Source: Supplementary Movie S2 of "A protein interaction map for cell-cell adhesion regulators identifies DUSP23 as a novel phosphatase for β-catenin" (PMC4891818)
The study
The authors map protein interactions of candidate cell-cell adhesion regulators in MCF10A human mammary epithelial cells, then use siRNA knockdown to test what one of them, the phosphatase DUSP23, does in adhesion and collective migration.

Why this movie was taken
It is one of a set of three comparing control cells (siRNA to GFP) with cells given either of two siRNA duplexes against DUSP23. The label in the frames says this one is DUSP23 duplex 2. Cells were briefly trypsinized and replated as a suspension on glass coated with protein A and then purified Fc-E-cadherin, with BSA to block non-specific binding. Single panel, phase contrast, 20X objective, 37 °C, 5% CO2; no fluorescent marker. The printed clock (h:mm:ss) runs from 0:01:13 to 22:51:49 over 56 frames, about 25 min apart. A scale bar is drawn; its length is not stated for the movie (50 µm in the matching figure).

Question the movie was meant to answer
How do cells treated with this DUSP23 siRNA behave on an E-cadherin-coated surface over about a day?

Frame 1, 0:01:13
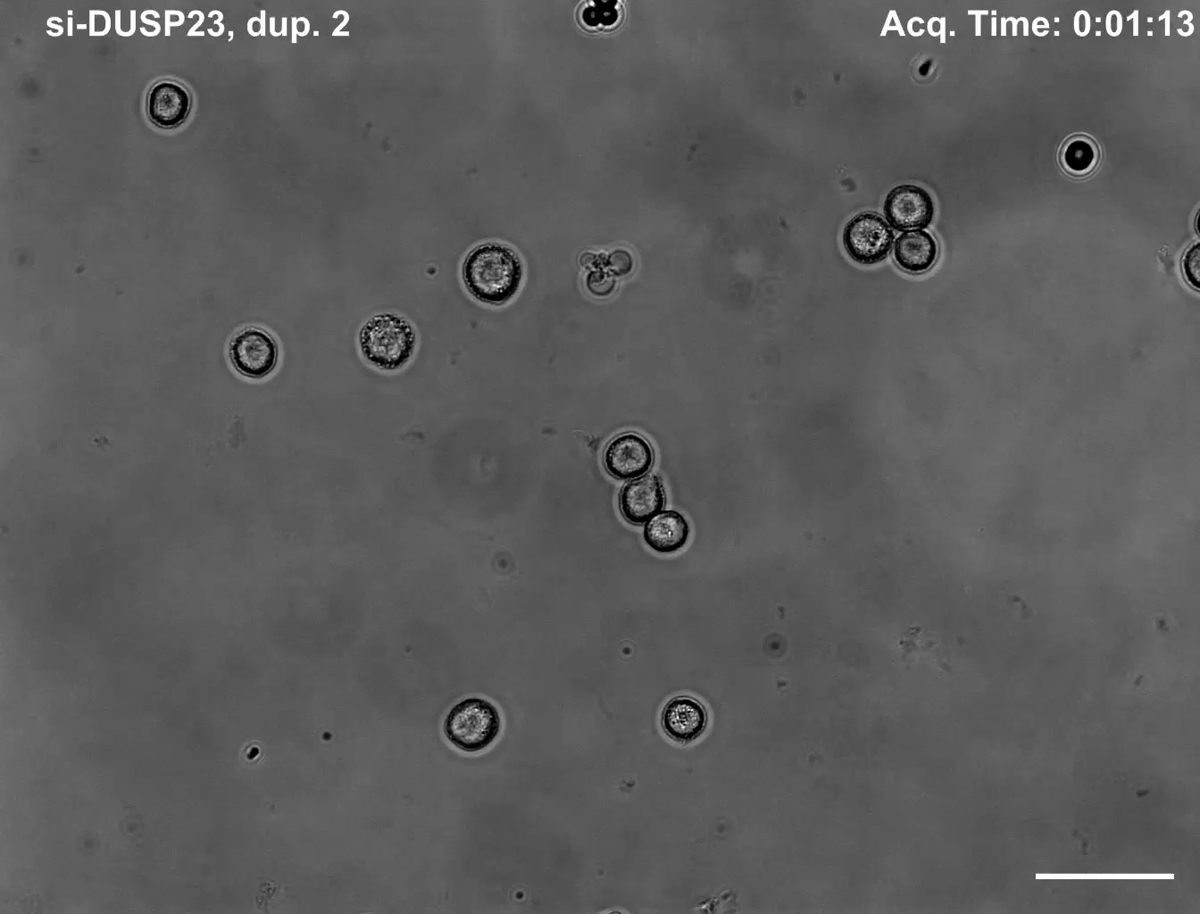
Each MCF10A cell meets an artificial neighbour here: glass on which protein A holds E-cadherin's extracellular domain by its Fc tag. Cadherin on the cell's underside can bind that layer in a calcium-dependent way, as it would bind cadherin on another cell. In epithelia generally, the cadherin tail recruits p120- and β-catenin, and α-catenin links the complex to actin. Rac- and Arp2/3-driven protrusion then widens the contact, while myosin tension loads it. BSA limits other attachment, although over many hours cells may secrete matrix and engage integrins too. The experiment asks how cells depleted of DUSP23 attach, spread and move on this surface; a phosphatase could plausibly tune the phosphorylation of junction proteins, but this movie alone cannot show that.

At about one minute on the clock, the cells have not spread. The intact ones are still spheres with sharp, bright-haloed edges and no lamellipodia, as expected when cortical tension dominates after detachment. Most sit alone, but two trios touch, either incompletely dissociated or settled together; their contacts are narrow, with each cell keeping its round outline. A blebbed cluster and a dense dark sphere are probably dying cells or remnants. Whether the spheres have bound the cadherin layer or merely rest on it cannot yet be told.

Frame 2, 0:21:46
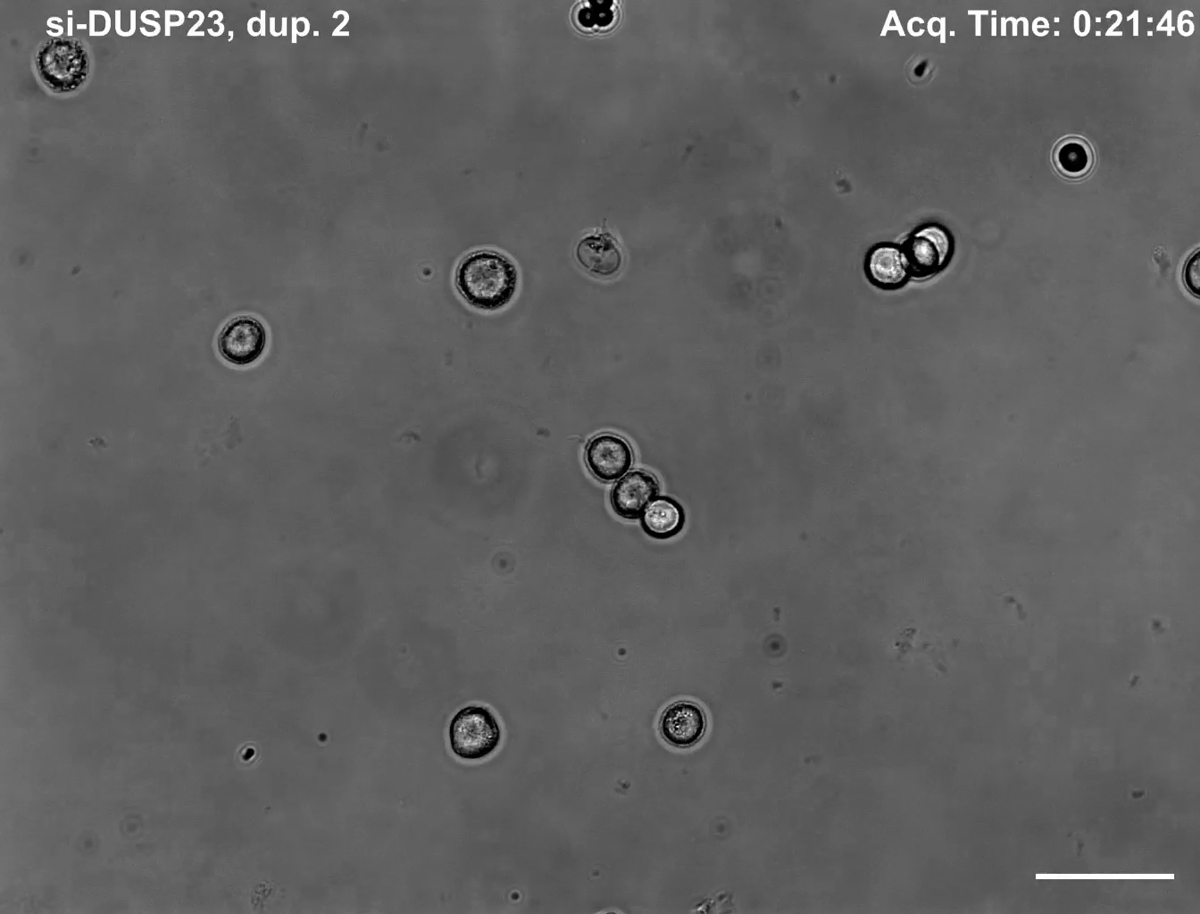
The cells have not yet turned contact with the cadherin layer into spreading: about 20 minutes later, the intact ones remain spheres without lamellipodia, so cortical tension still outweighs protrusion. Their grip also looks weak or uneven. Several singles have barely moved, but two in the upper left have left their places and only one round cell now lies nearby. Without protrusions, that displacement is more likely drift or rolling than crawling. Trypsin may have clipped some surface cadherin, delaying attachment; no comparison here links this to DUSP23 loss.

The cells' hold on one another outlasts these movements. The compact trio has rearranged, with two cells overlapping and apparently stacked above the focal plane, while the chain stays joined as it shifts and its end cell lifts slightly. Adhesion between them could do this, though loose settling could contribute. The blebbed cluster is now one pale, swollen body with condensed contents, strengthening the reading of a dying cell losing membrane integrity.

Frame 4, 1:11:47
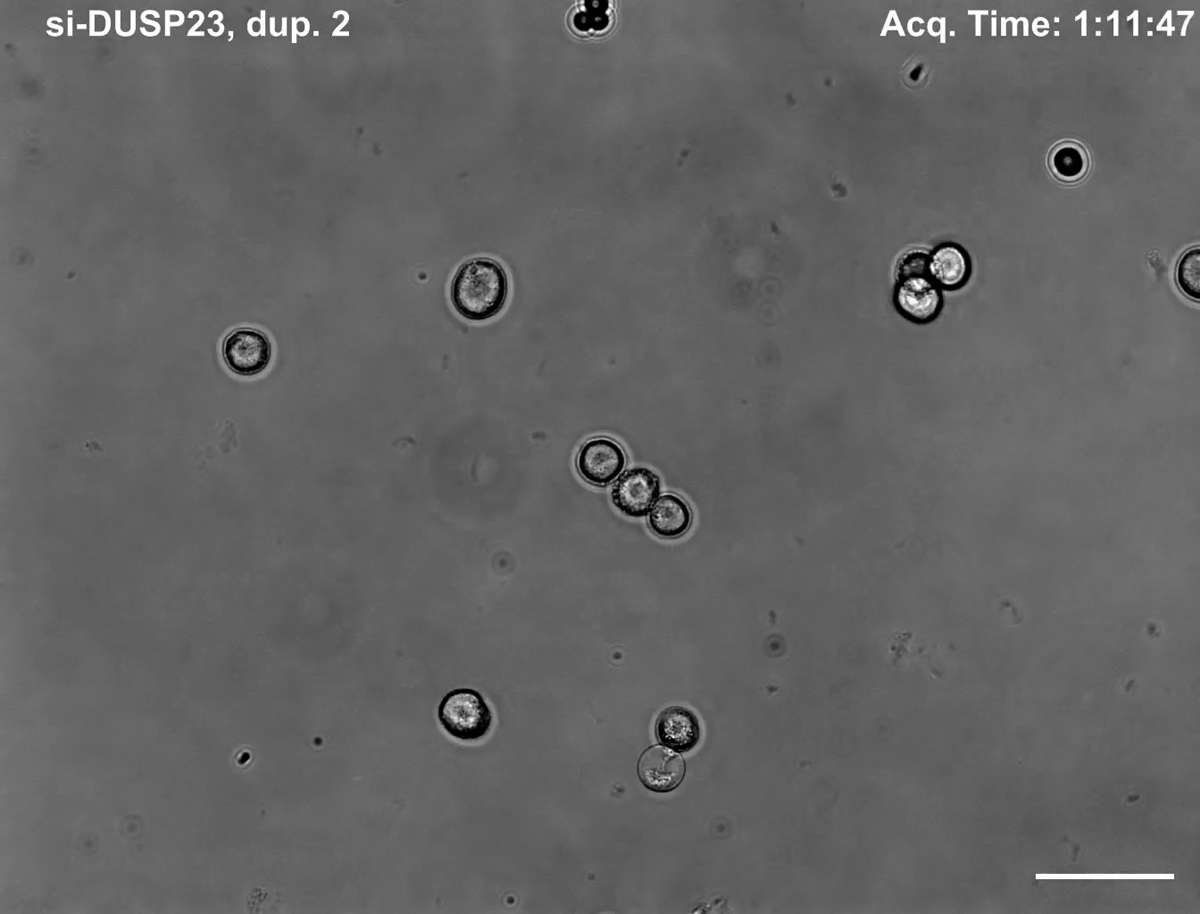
The cells still have not converted cadherin contact into spreading. Seventy minutes in, they remain rounded and no broad lamellipodium is visible. The large single cell has become slightly oval and the middle cell of the chain has a rougher margin, so their cortex may be active, but neither has flattened. Grip varies from cell to cell: the lower right single has held its place while the lower left one has shifted by a fraction of its diameter, and the last round cell in the upper left corner was gone by 0:41. The departed cell was probably only loosely bound.

Cell-cell contacts hold but act like flexible hinges. The chain's end cell swung around its partner and back, and now sits in the same focal plane, probably lowered onto the glass. The other trio has pivoted into a triangle, with two cells still raised. The swollen dying cell rounded up, then left; the similar pale ghost now against the lower right cell is probably the same body, carried there passively.

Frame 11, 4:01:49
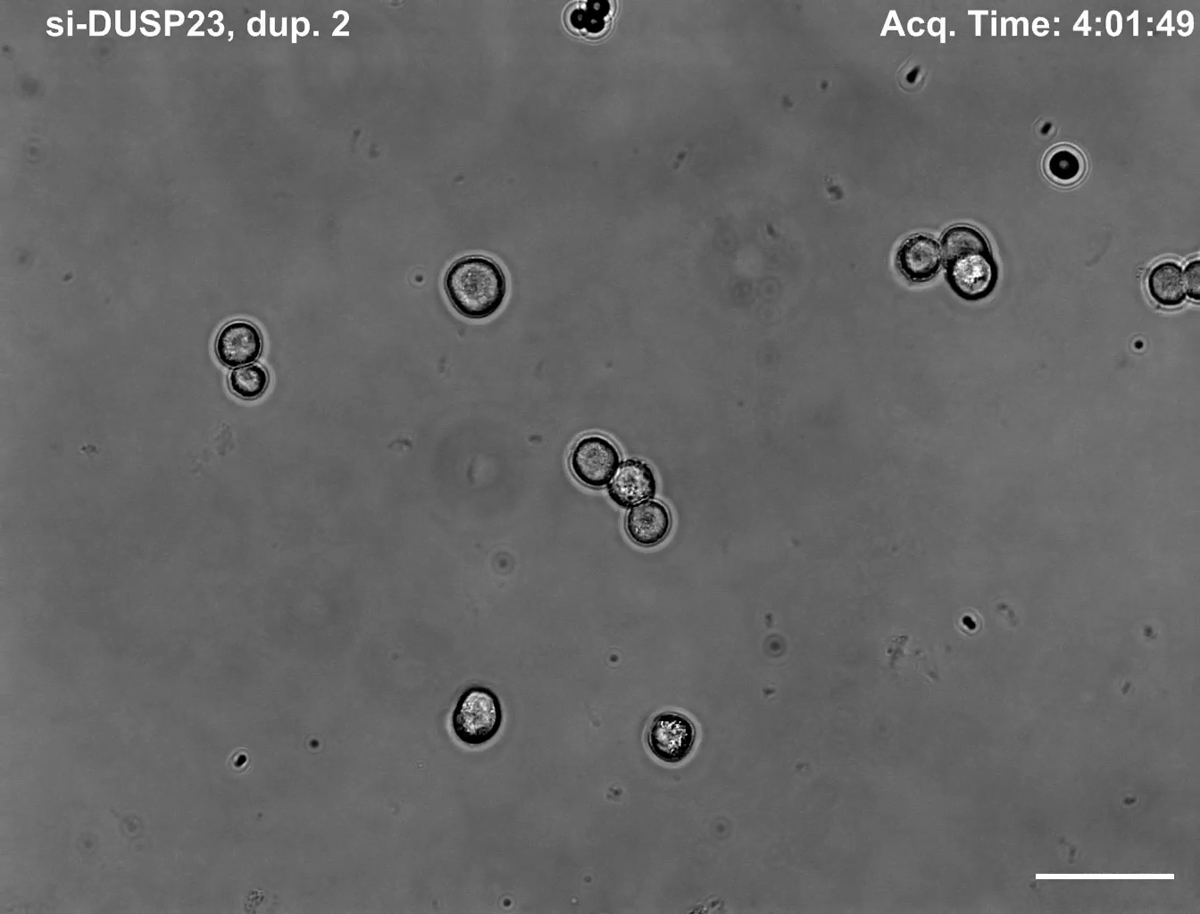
Four hours in, the cells progress through mitosis before they spread on the cadherin layer. The right-edge cell divides: it is a single sphere at 2:51, a dumbbell with a dark chromosome mass in its visible lobe at 3:21, and two touching, smaller cells by 3:41. The cell cycle therefore runs without a broad foothold, and the daughters stay in contact. Everywhere else the cells remain rounded without lamellipodia, so cadherin binding, if present, has not produced enough protrusion to overcome cortical tension. The large single has returned from oval to round, and the chain's middle cell keeps its knobbly margin: both fit an active cortex without flattening.

The left single gains a partner in another way. A small round cell lies free nearby at 2:51 and a similar one touches the left single at 3:21, while that cell keeps nearly its full size. A drifting cell that stuck is more likely than a division.

The upper right trio keeps rolling over itself without separating, lowering one cell into focus on the left, so its contacts are cohesive yet compliant. The ghost beside the lower right cell collapses by 1:41 to a small pale remnant that stays against the cell and is hidden by 4:01. Another swollen ghost drifted through from 1:41, making my earlier identification of that body less certain.

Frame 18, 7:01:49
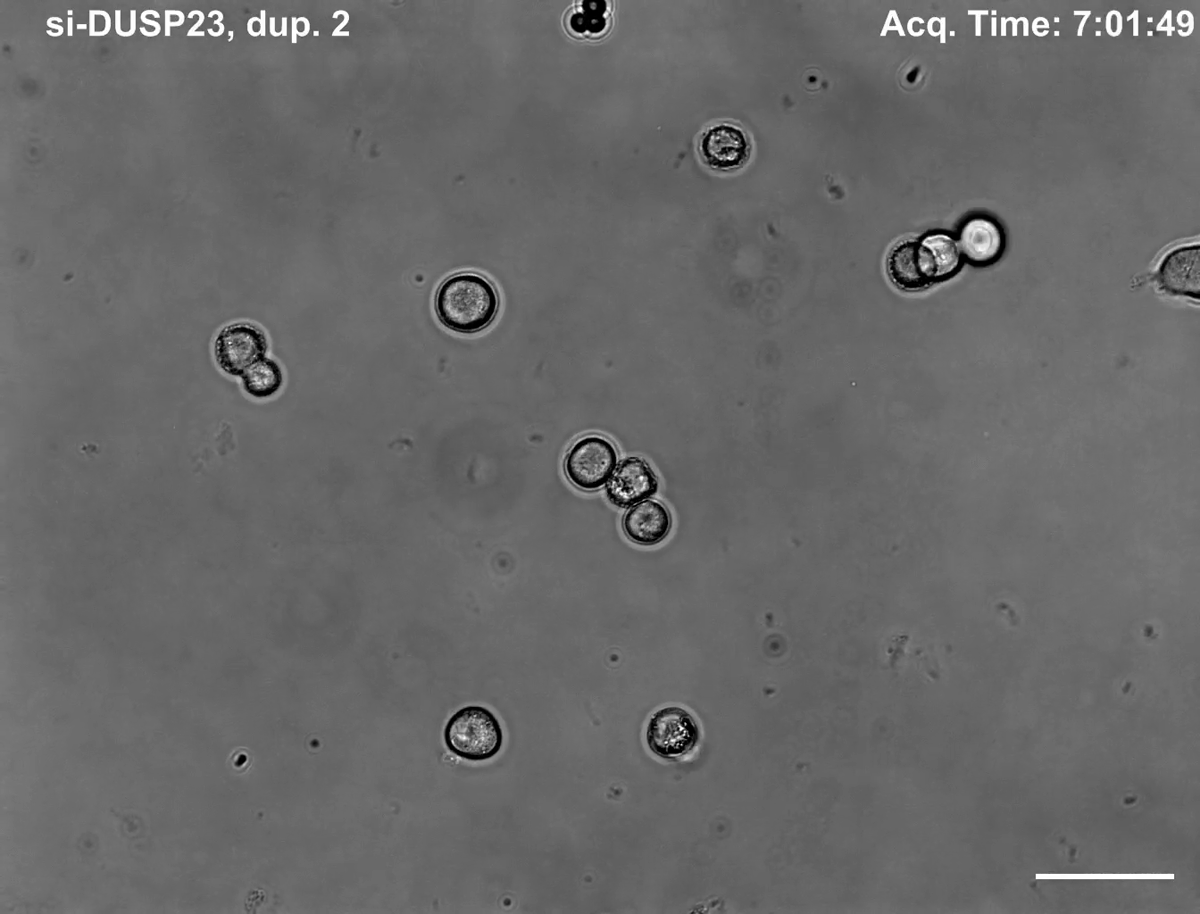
The first change of outline appears at the right edge, where the two daughters draw together. A seam and notch still part them at 5:21, and by 6:11 to 7:01 they share a broader, angular outline, as expected if their contact widens after mitosis. The spike on their free side is not a protrusion: it is a particle that has lain beside this cell since the first frame and that the daughters now touch and swing round. A thin, ragged fringe under the free edge from 6:11 could be a small, local actin protrusion. Much of the pair lies out of view. Everywhere else cells stay rounded, although the chain's middle cell has turned knobbly and angular, suggesting an active cortex and perhaps early anchorage.

The upper right trio's raised cells drew into a nearly continuous outline by 6:11, then reappeared as separate spheres in a string, still joined. Cadherin-based compaction would fit, but it was not stabilised, and overlap above focus could exaggerate it.

A rough-edged single, apparently the same cell, travelled up the field from 5:01, covering many diameters without lamellipodia before slowing. That is too fast for epithelial crawling, so it probably drifted or rolled over a surface it gripped poorly. The pale bulge on the lower right cell is probably the collapsed ghost showing again rather than a new bleb.

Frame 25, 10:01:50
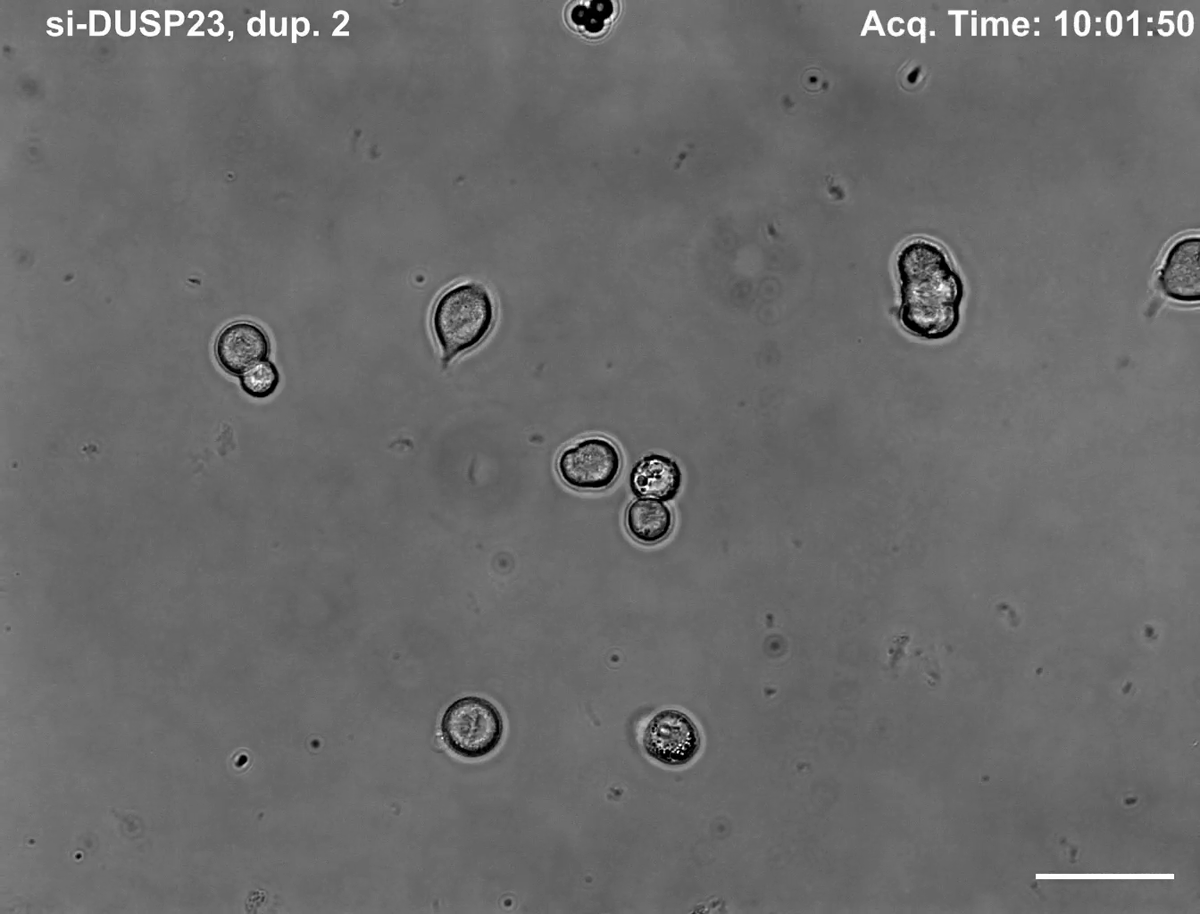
The cells are dividing while still barely attached, and the daughters then pull together. By 7:51 the chain's upper end cell has been replaced by two smaller, equal cells in its place, as expected of mitosis. In the upper right trio both end cells have likewise given way to smaller pairs. The large middle cell is gone by 8:21, when about six smaller bodies can be counted, so it probably divided too. Arrival of drifting cells would not explain the lost parents. The trio's earlier return to separate spheres therefore probably reflected mitotic rounding rather than failed compaction.

From 8:21 to 9:31 that group closes into a compact cluster, and the chain's daughters become one bilobed body. Cadherin contacts expanding under actomyosin tension would produce this. The rough, granular middle cell, which shows small round vacuoles from about 9:01, does not join in: the doublet separates from it by 10:01.

The large single elongates by 7:51 and keeps a pointed tail. The tail ends on a small speck that had lain still on the glass nearby, so the cell is probably anchored at that spot; whether through cadherin or by sticking to the speck cannot be told. No broad lamellipodium forms. The right-edge cells round into separate lobes again at 8:21, still touching their particle, then close up by 9:31. Spreading thus remains limited and reversible.

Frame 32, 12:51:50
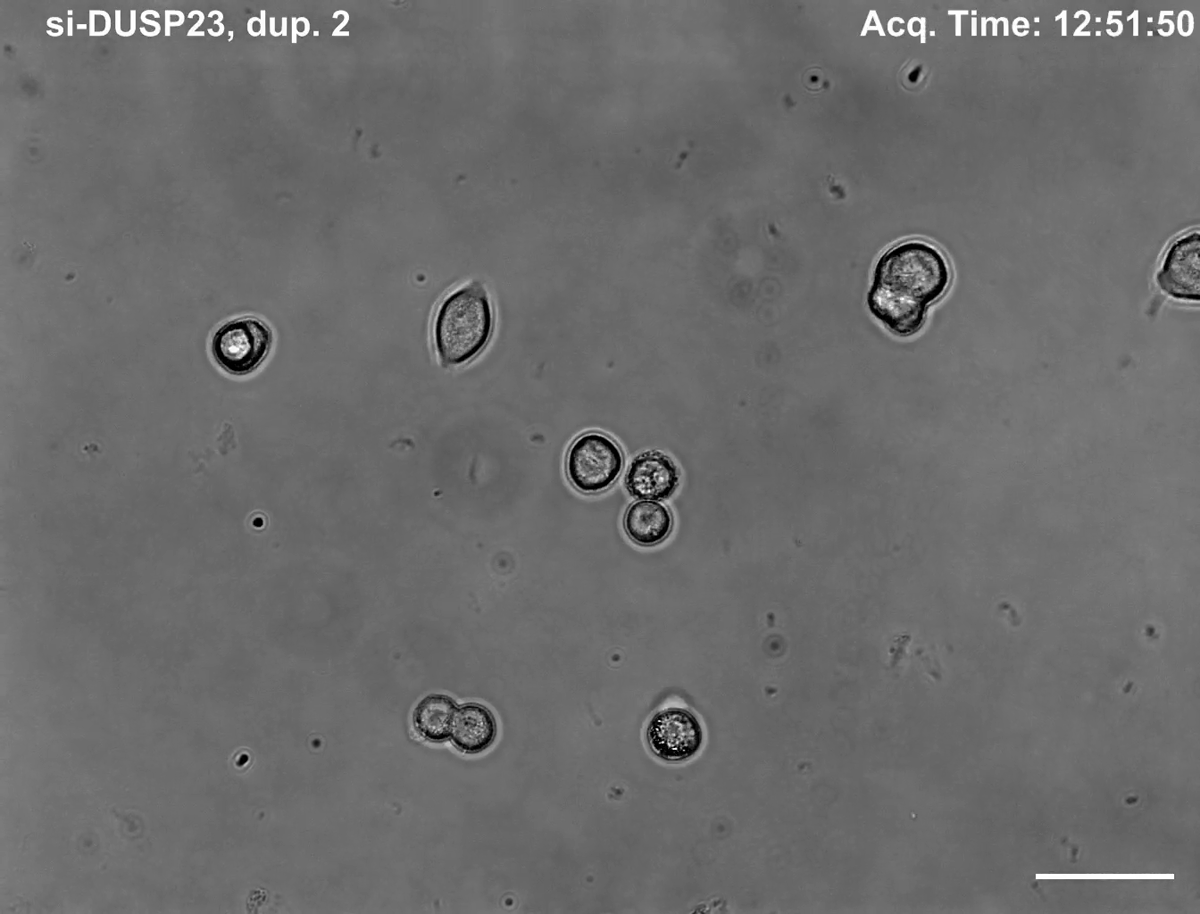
The same sequence repeats elsewhere: cells divide with little attachment, then their contacts draw the progeny together. By 10:21 the lower left single has become two equal, smaller cells, and the larger cell of the left pair has given two daughters beside its small partner. That trio shrinks into one rounded outline by 12:51, with a bright cell set inside or above a crescent-shaped one. Stacking could explain this, but E-cadherin-dependent entosis, known in detached MCF10A cells, is possible. The chain's daughters close from a bilobed doublet into a near sphere, and the upper right cluster loses most internal boundaries, as expected of cadherin compaction under actomyosin tension. The lower left daughters stay distinctly bilobed, so compaction varies.

The rough cell touches the doublet again from 10:21 but loses it by 12:21: that contact never matures. The elongated single becomes a spindle and holds its place, suggesting anchorage at both ends without broad spreading.

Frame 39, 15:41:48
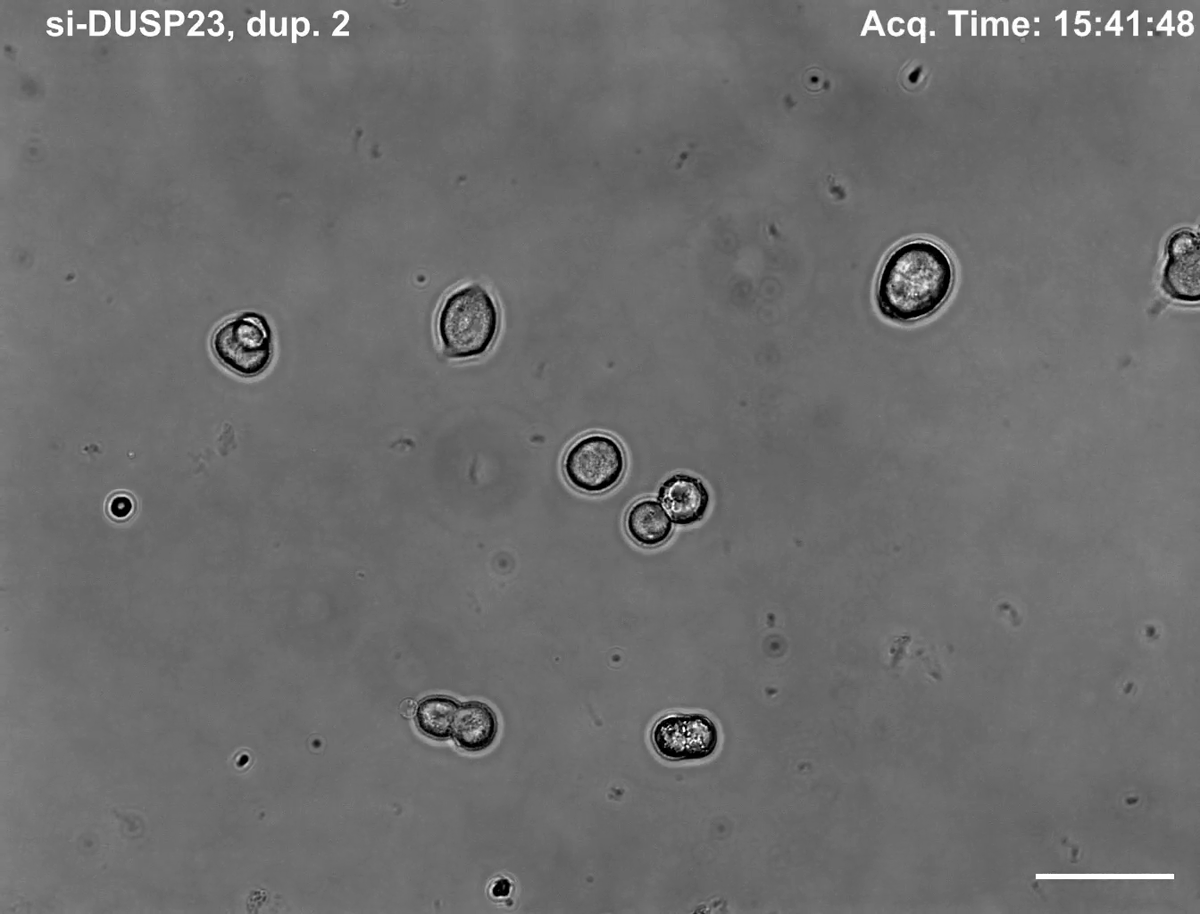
Compaction now runs to completion in the upper right cluster. Its protruding bright lobe is drawn in between 13:21 and 14:01, and the cluster then stays one smooth ovoid, so this closure is stable, consistent with cadherin contacts holding against actomyosin tension.

The lower right cell joins the pattern. It divides between 14:01 and 14:31, and by 15:21 its two equal daughters have flattened together into a short bilobed body. The lower left daughters, by contrast, remain bilobed, so compaction is not automatic after division.

In the left trio, the bright cell held its inset position until 15:01, then shifted to the group's edge by 15:21. That weakens the entosis reading and favours stacking, although release of an engulfed cell is possible. The rough cell pivots around its small partner, away from the compacted doublet, without widening the contact.

The spindle cell's anchorage switches on and off. It rounds up at 14:31, is tapered again by 15:01, rounds once more by 15:21 and shows only blunt corners at 15:41. Recovery within about half an hour and without division points to release and renewal of a local attachment rather than mitosis. A rounded lobe appears on the right-edge cells, perhaps a bleb or a raised cell. No cell spreads broadly.

